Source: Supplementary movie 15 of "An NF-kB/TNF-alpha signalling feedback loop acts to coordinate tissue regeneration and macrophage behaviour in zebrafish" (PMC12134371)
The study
The authors cut the tailfin of living, anaesthetised zebrafish larvae behind the notochord, film macrophages, and test what NF-kB and TNF-alpha signalling do in their response to injury and in fin regrowth.

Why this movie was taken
It shows larvae whose macrophages express IkBA-SR, a super-repressor that blocks NF-kB activity (fms:gal4; UAS:IkBA-SR). They were not injected with tnfa gRNA/Cas9 and serve as the uninjected controls for injected siblings, filmed separately. The legends and main text number the movies differently, but both point to IkBA-SR without tnfa CRISPR. Macrophages are magenta (probably NfsB-mCherry). Yellow lines are Imaris tracks of individual macrophages, already drawn in full in the first frame. Single 3D view with a grid; small overview inset at lower left. The injury is at the bottom. The clock at lower right runs from 0:00:00 to about 3:50:54 (h:min:s); larvae were filmed for 4 h after amputation. Scale not stated.

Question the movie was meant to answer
How do macrophages with blocked NF-kB activity move after a tailfin injury, in speed and in direction?

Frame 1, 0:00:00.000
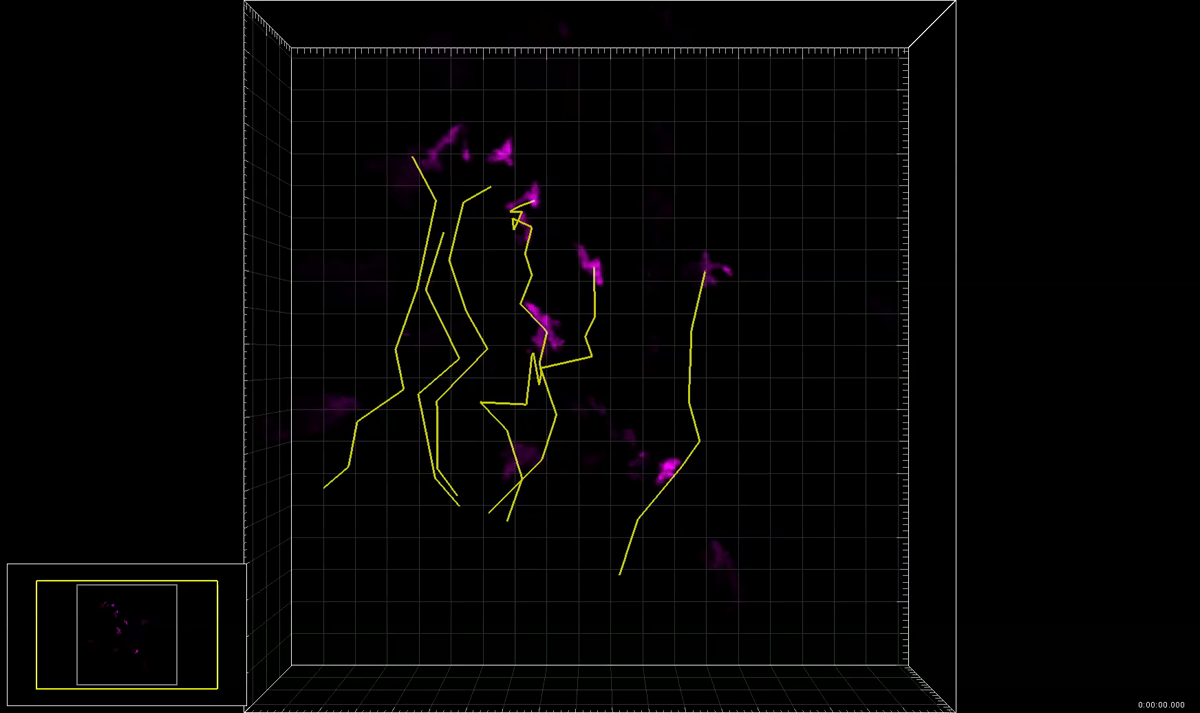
The system is the cut tail of a zebrafish larva and the macrophages that patrol it. Wounded tissue releases early signals, including calcium waves, hydrogen peroxide and chemokines; macrophages polarise their actin and crawl through the fin tissue toward the cut, where they clear debris and shape inflammation and regrowth. Which signals recruit them is less settled: in cut larval fins, macrophage recruitment needed intracellular calcium release, but not reactive oxygen species or extracellular ATP (PMC8032883). Damage signals also activate NF-kB: IkBA is phosphorylated and degraded, freeing NF-kB to switch on inflammatory genes such as tnfa. In these macrophages the super-repressor resists that degradation, so NF-kB should stay held in check, although the movie carries no readout of this. With tnfa left unedited, the test is whether the cells can still migrate quickly and on course.

At the start, about nine bright macrophages are scattered, most still well away from the wound, with one bright cell and several fainter bodies nearer it. Many are elongated or branched, as expected of cells extending protrusions, but a single frame cannot show movement. The fainter bodies may express less reporter, lie deeper, or be pigment cells that also use the fms promoter. The tracks preview later paths: all end closer to the wound, some fairly direct, others with early dithering or sideways detours. That suggests directed migration survives NF-kB blockade, but speed, and any difference from normal macrophages, cannot be judged yet.

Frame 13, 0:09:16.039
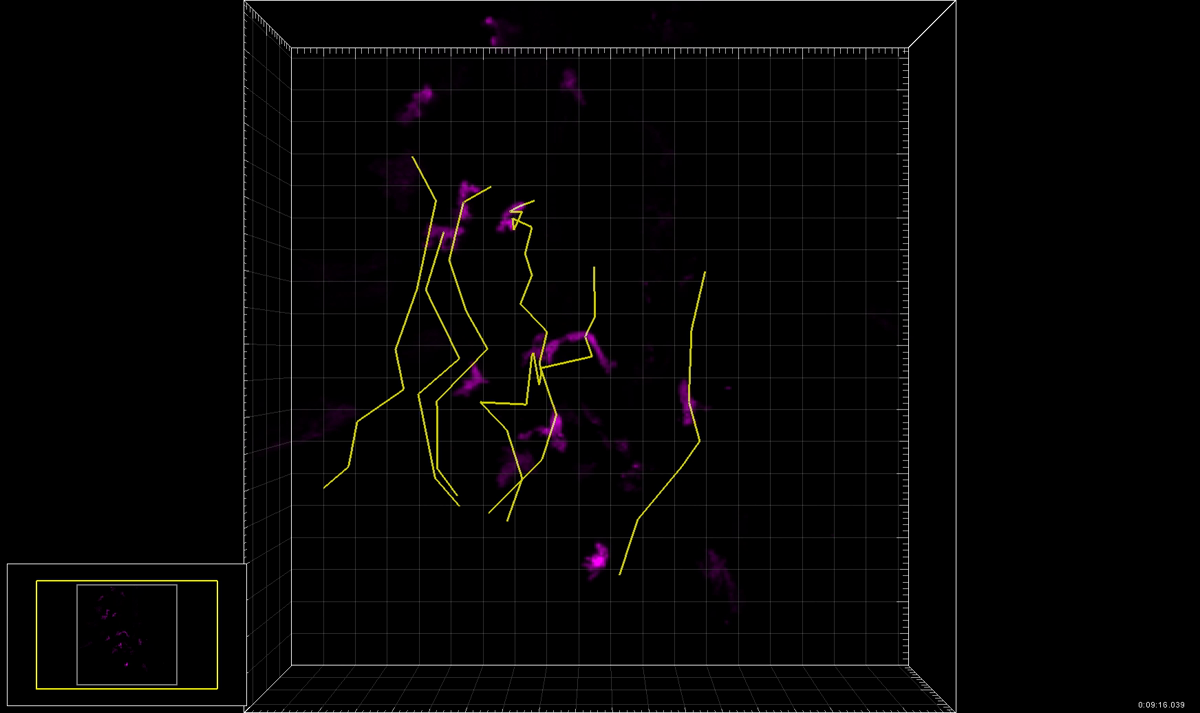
Several macrophages are already crawling quickly toward the cut, so blocking NF-kB has not stopped wound-directed motility from starting. The cell beside the lone track, on the side of the fin away from the three parallel tracks, goes about four grid squares woundward, changing from branched to slim, as expected when one leading protrusion wins out. The bright macrophage nearer the wound covers a similar distance. Dim bodies close to the wound shift only about a third of a square, so whole-tail drift explains little of this.

The response is uneven. One upper macrophage makes only short, sideways progress, perhaps still sampling conflicting or weak cues, while a mid-fin cell advances and then appears to stretch into a long arch, although two touching cells could look the same. More macrophages come into view from the trunk side, suggesting recruitment from farther away.

Guidance this early probably acts directly on the cytoskeleton, without new NF-kB-driven transcription. In other larvae, inhibiting NF-kB after a fin cut lowered tnfa activation but not the number of macrophages recruited (PMC8032883). Images update only every four to five minutes, so brief turns are missed.

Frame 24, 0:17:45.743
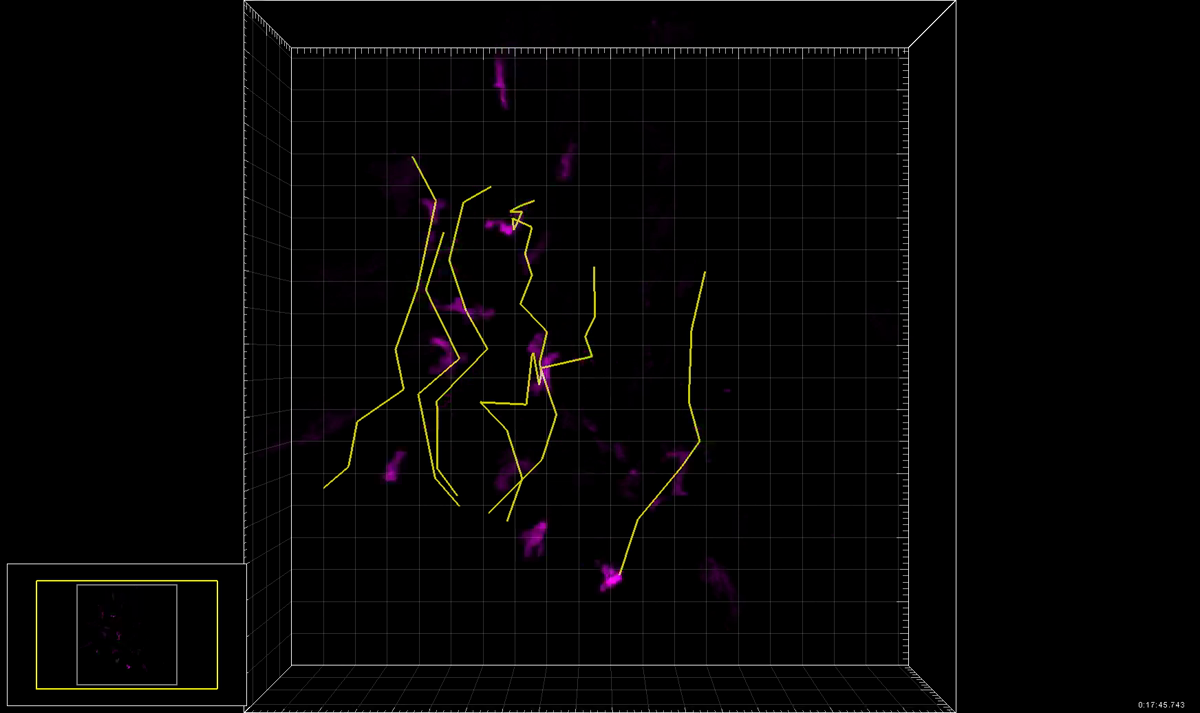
Recruitment is now spreading along the tail: macrophages nearer the trunk advance in a stream, so cells with the NF-kB block both start and sustain wound-directed crawling. On the flank that carries the three parallel tracks, three macrophages each gain roughly three to four grid squares woundward, at a fairly even pace, and two more follow from the trunk. Ahead of them, a branched cell first splays several arms, then gathers into a compact body and moves closer to the cut, probably by choosing one protrusion and retracting the rest. Across the fin, the lone-track cell keeps going, by a little over two squares.

The earlier arch was two touching cells, not one stretched cell: they separate, then the slimmer one swings sideways and meets its neighbour again. This detour could reflect contact, tissue obstacles or competing cues.

The upper macrophage still dithers, although others nearby advance, so its hesitation seems specific to that cell or its surroundings. The bright macrophage nearest the cut slows after a short advance, perhaps on nearing its target, though the wound edge is not visible.

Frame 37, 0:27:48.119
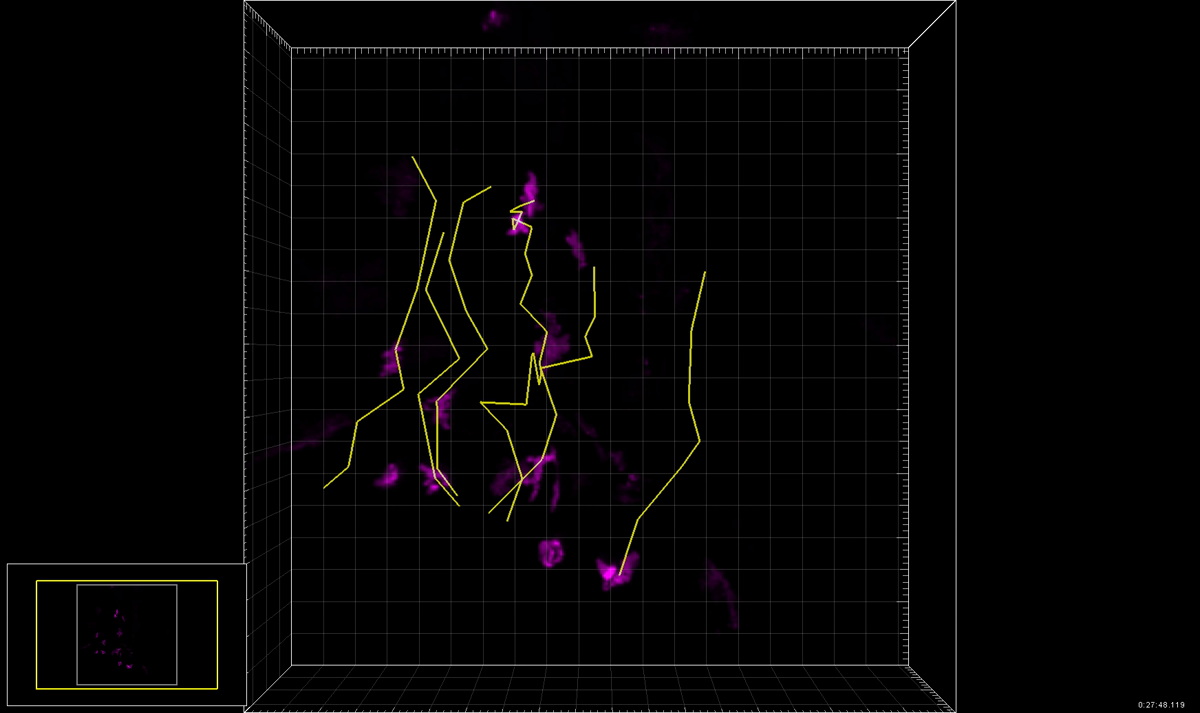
Recruitment is turning into accumulation: fast-crawling macrophages now join cells already near the cut, so NF-kB blockade does not prevent arrival. The lone-track cell covers about three more grid squares and touches the bright macrophage, which has hardly moved. Its track ends at this contact, so it describes the approach rather than later behaviour at the wound, perhaps because the cells could no longer be told apart.

On the flank across from it, three macrophages keep advancing woundward, the foremost nearly completing its track, beside one that has already stopped. Of the touching mid-fin pair, one leaves and travels about three squares, then splays several arms beside a dim, stationary body; the other stays and broadens. Contact therefore did not trap both cells.

Nearer the wound, one elongated macrophage rounds into a hollow-looking body and almost stops. A large vacuole holding engulfed debris could explain this, but so could a ruffled, rounded cell. Another macrophage arrives from the trunk and meets the still-dithering cell, strengthening the case that its hesitation is local.

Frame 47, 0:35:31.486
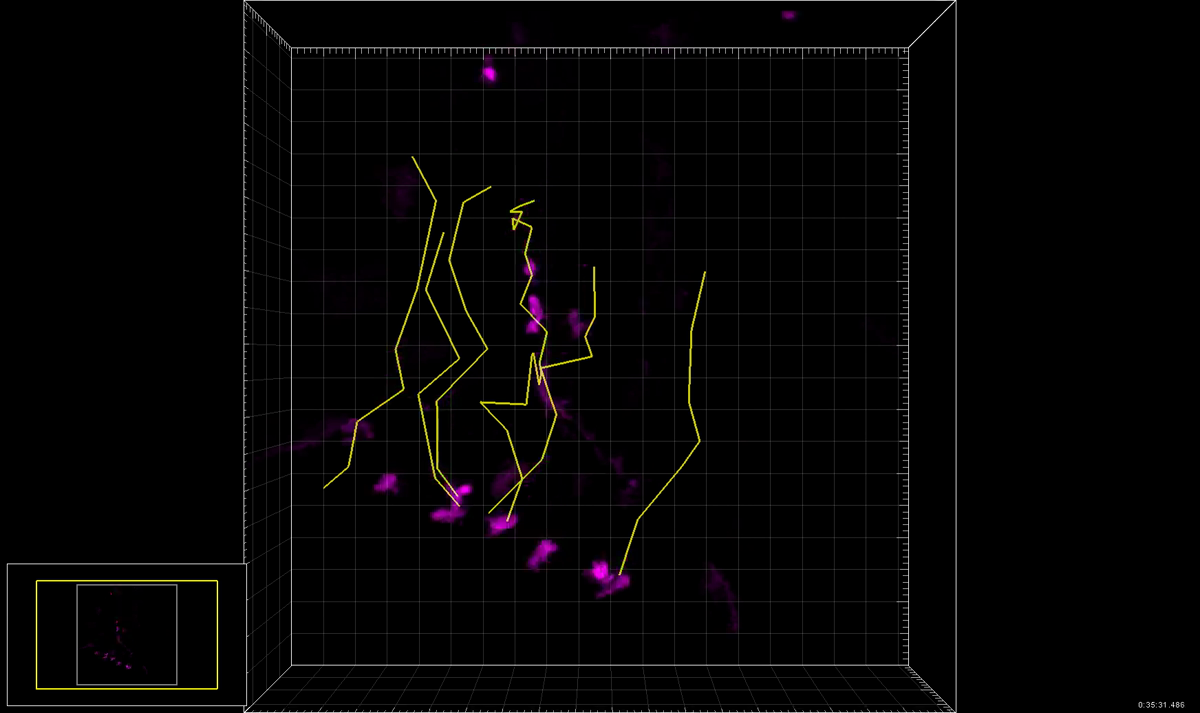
The macrophages are gathering into a row. Five or six compact cells now form an oblique line across the fin, probably just short of the cut, as expected if they stop where a wound cue peaks or tissue blocks them. The trailing twin-track cell runs about three squares and catches the one ahead, while the splayed cell pulls in its arms and stops beside them. Cells already in the row scarcely advance, so slowing goes with position rather than general exhaustion.

Upstream, the dithering macrophage finally commits: it and its new neighbour move off woundward together, about two to three squares. Its hesitation was therefore reversible, and NF-kB blockade did not prevent its recovery; a changed cue or contact could have released it. Another bright, rounded macrophage enters from the trunk, so supply continues.

The hollow-looking cell closes within minutes and then elongates, which favours transient ruffling over a lasting vacuole. Many cells look rounder and brighter at once, partly perhaps from imaging.

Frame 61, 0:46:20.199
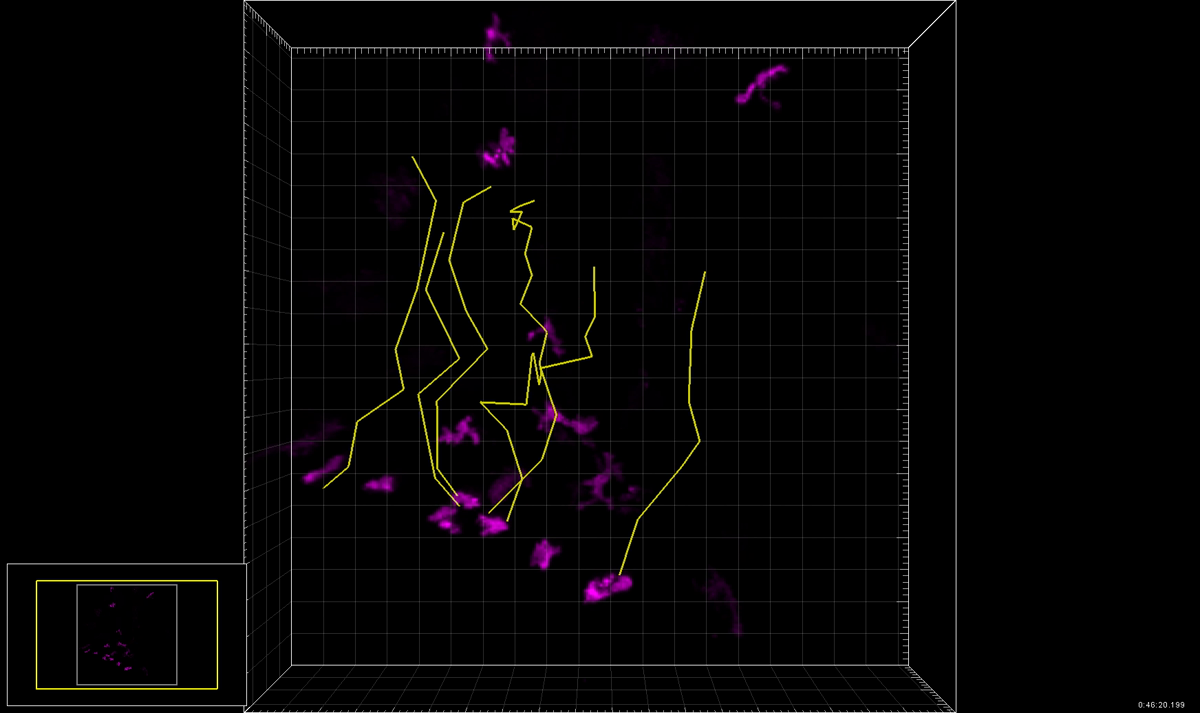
A second wave of macrophages is heading for the cut while the first row holds its place, so with NF-kB blocked both recruitment and stopping near the wound persist. The two upper macrophages that set off together now part: the neighbour covers about four grid squares, while the once-dithering cell advances about two, through a small zigzag. Speed therefore still varies between cells in similar surroundings. The outermost flank cell nears the end of its track.

From the trunk, a compact macrophage opens into several arms and advances over two squares, another follows, and a slender one enters on the opposite side. The general rounding has thus reversed. Cues from the wounded epithelium, where fms:gal4 should not drive the repressor, could sustain this supply; neutrophils are a less likely source, since larvae lacking them still recruit macrophages to a fin cut (PMC8032883).

Row cells reshape in place, and the bright touching pair becomes harder to separate, probably through closer contact rather than fusion. The faint bodies that have not moved since the start may be pigment cells such as xanthophores, which can also express fms, rather than deeper macrophages.

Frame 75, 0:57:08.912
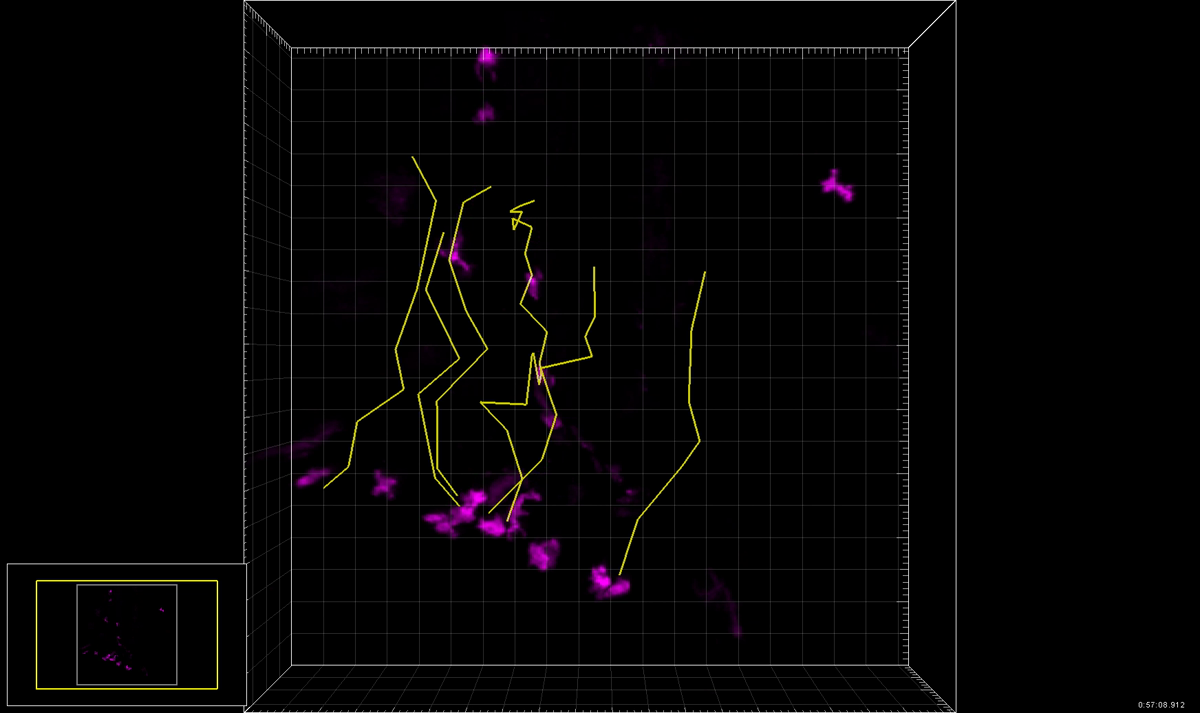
The second wave is now joining the row, so macrophages with NF-kB blocked are still being recruited nearly an hour into the recording. One splayed cell quickly covers about two grid squares and gathers into a compact body among those already waiting. A dimmer mid-fin cell then reaches the same cluster, while the once-dithering cell lags, gaining about one square before elongating woundward.

The multi-armed body from the trunk, which I described as one macrophage, now separates into two, probably touching cells; division cannot be excluded. They diverge and crawl three to four squares along routes drawn for earlier cells, perhaps because both waves follow the same tissue corridors or cue. Farther trunkward, another small cell appears. The slender macrophage on the opposite side contracts, then re-extends and moves both woundward and sideways, so its heading is less exact.

The flank cell at its track's end and the bright pair reshape but barely advance, supporting position-dependent stopping.

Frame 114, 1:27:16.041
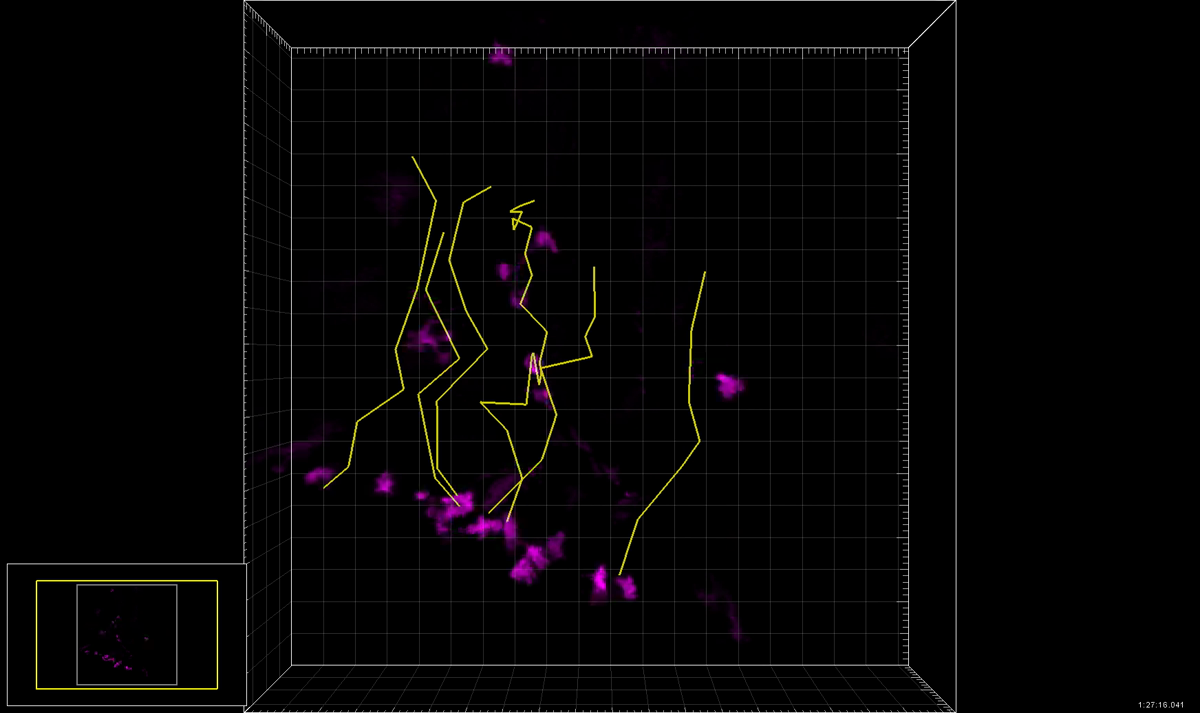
Macrophages with blocked NF-kB are still being recruited nearly 90 minutes into the recording, but travel and stopping now vary more between cells. The opposite-side macrophage gains about six grid squares woundward and three toward the midline; it starts slowly, then speeds up and swings inward, perhaps as the cue or a path through the tissue changes. A trunk cell runs seven to nine squares down the flank, and others follow into the mid-fin.

Of the two macrophages that diverged earlier, one reaches the mid-fin while the other shrinks and stalls. In the mid-fin the first comes within about a square of the once-dithering cell; one of them then swings aside and probably joins the row, and the other stalls well short of it. The drawn track gives the onward run to the once-dithering cell, but the images update too slowly to decide. Either way, one cell stops upstream, so position alone does not explain stopping as I suggested; local contacts or a weaker cue might. No visible track follows the opposite-side cell's route, so the tracks miss some of this variation.

Within the row, a neighbour joins the next cluster, which then loosens. The bright pair separates again, which supports contact rather than fusion.

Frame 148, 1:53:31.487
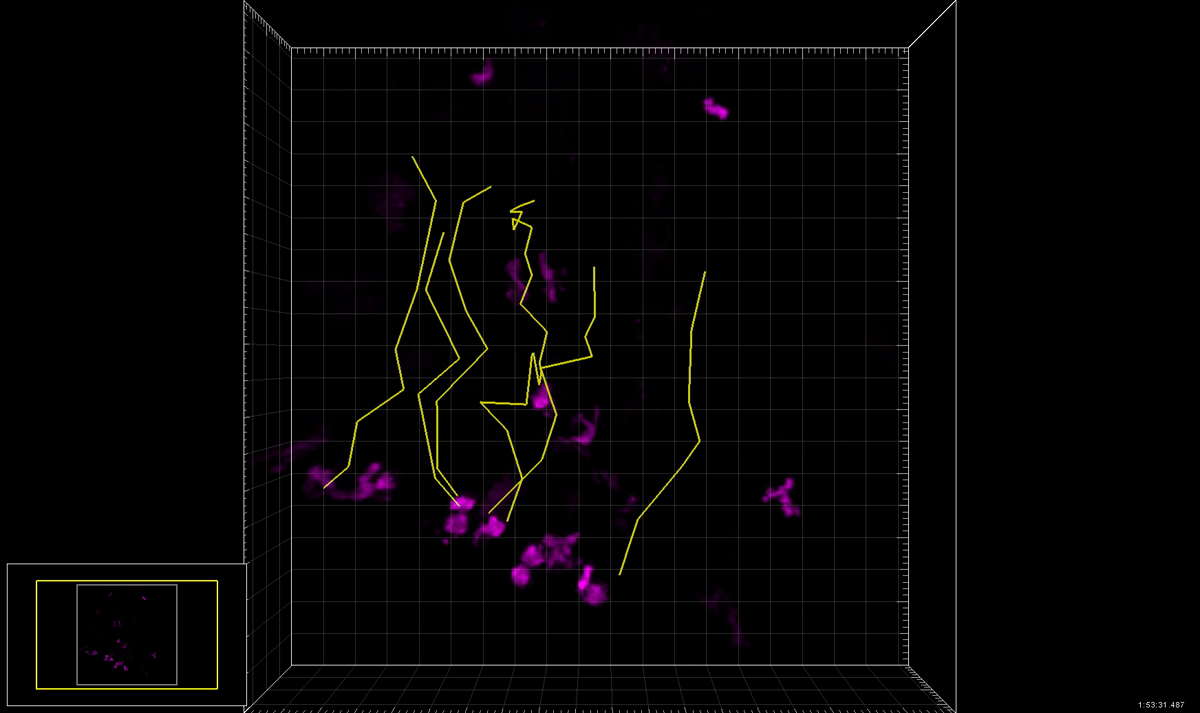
Two hours in, macrophages with blocked NF-kB are still arriving, but more of them stall or take detours than in the first wave. On the flank, a splayed macrophage covers four to five grid squares and joins the cells beside its row, so late recruitment still reaches the wound region. Another comes about seven squares down the mid-fin, then stretches out beside a slender cell that has barely advanced. Two more enter from the trunk.

The opposite-side macrophage swings briefly toward the midline, turns back outward, and only then heads woundward with several arms. Its earlier inward turn was therefore not a lasting correction; the wound cue may be weaker or more patchy there by now.

One mid-fin cell leaves its stalled neighbours and opens into a ring, from ruffling or a vacuole. Row cells round up and reshape, while the bright pair closes up and slides about one square along the row, so arrested cells keep some local motility.

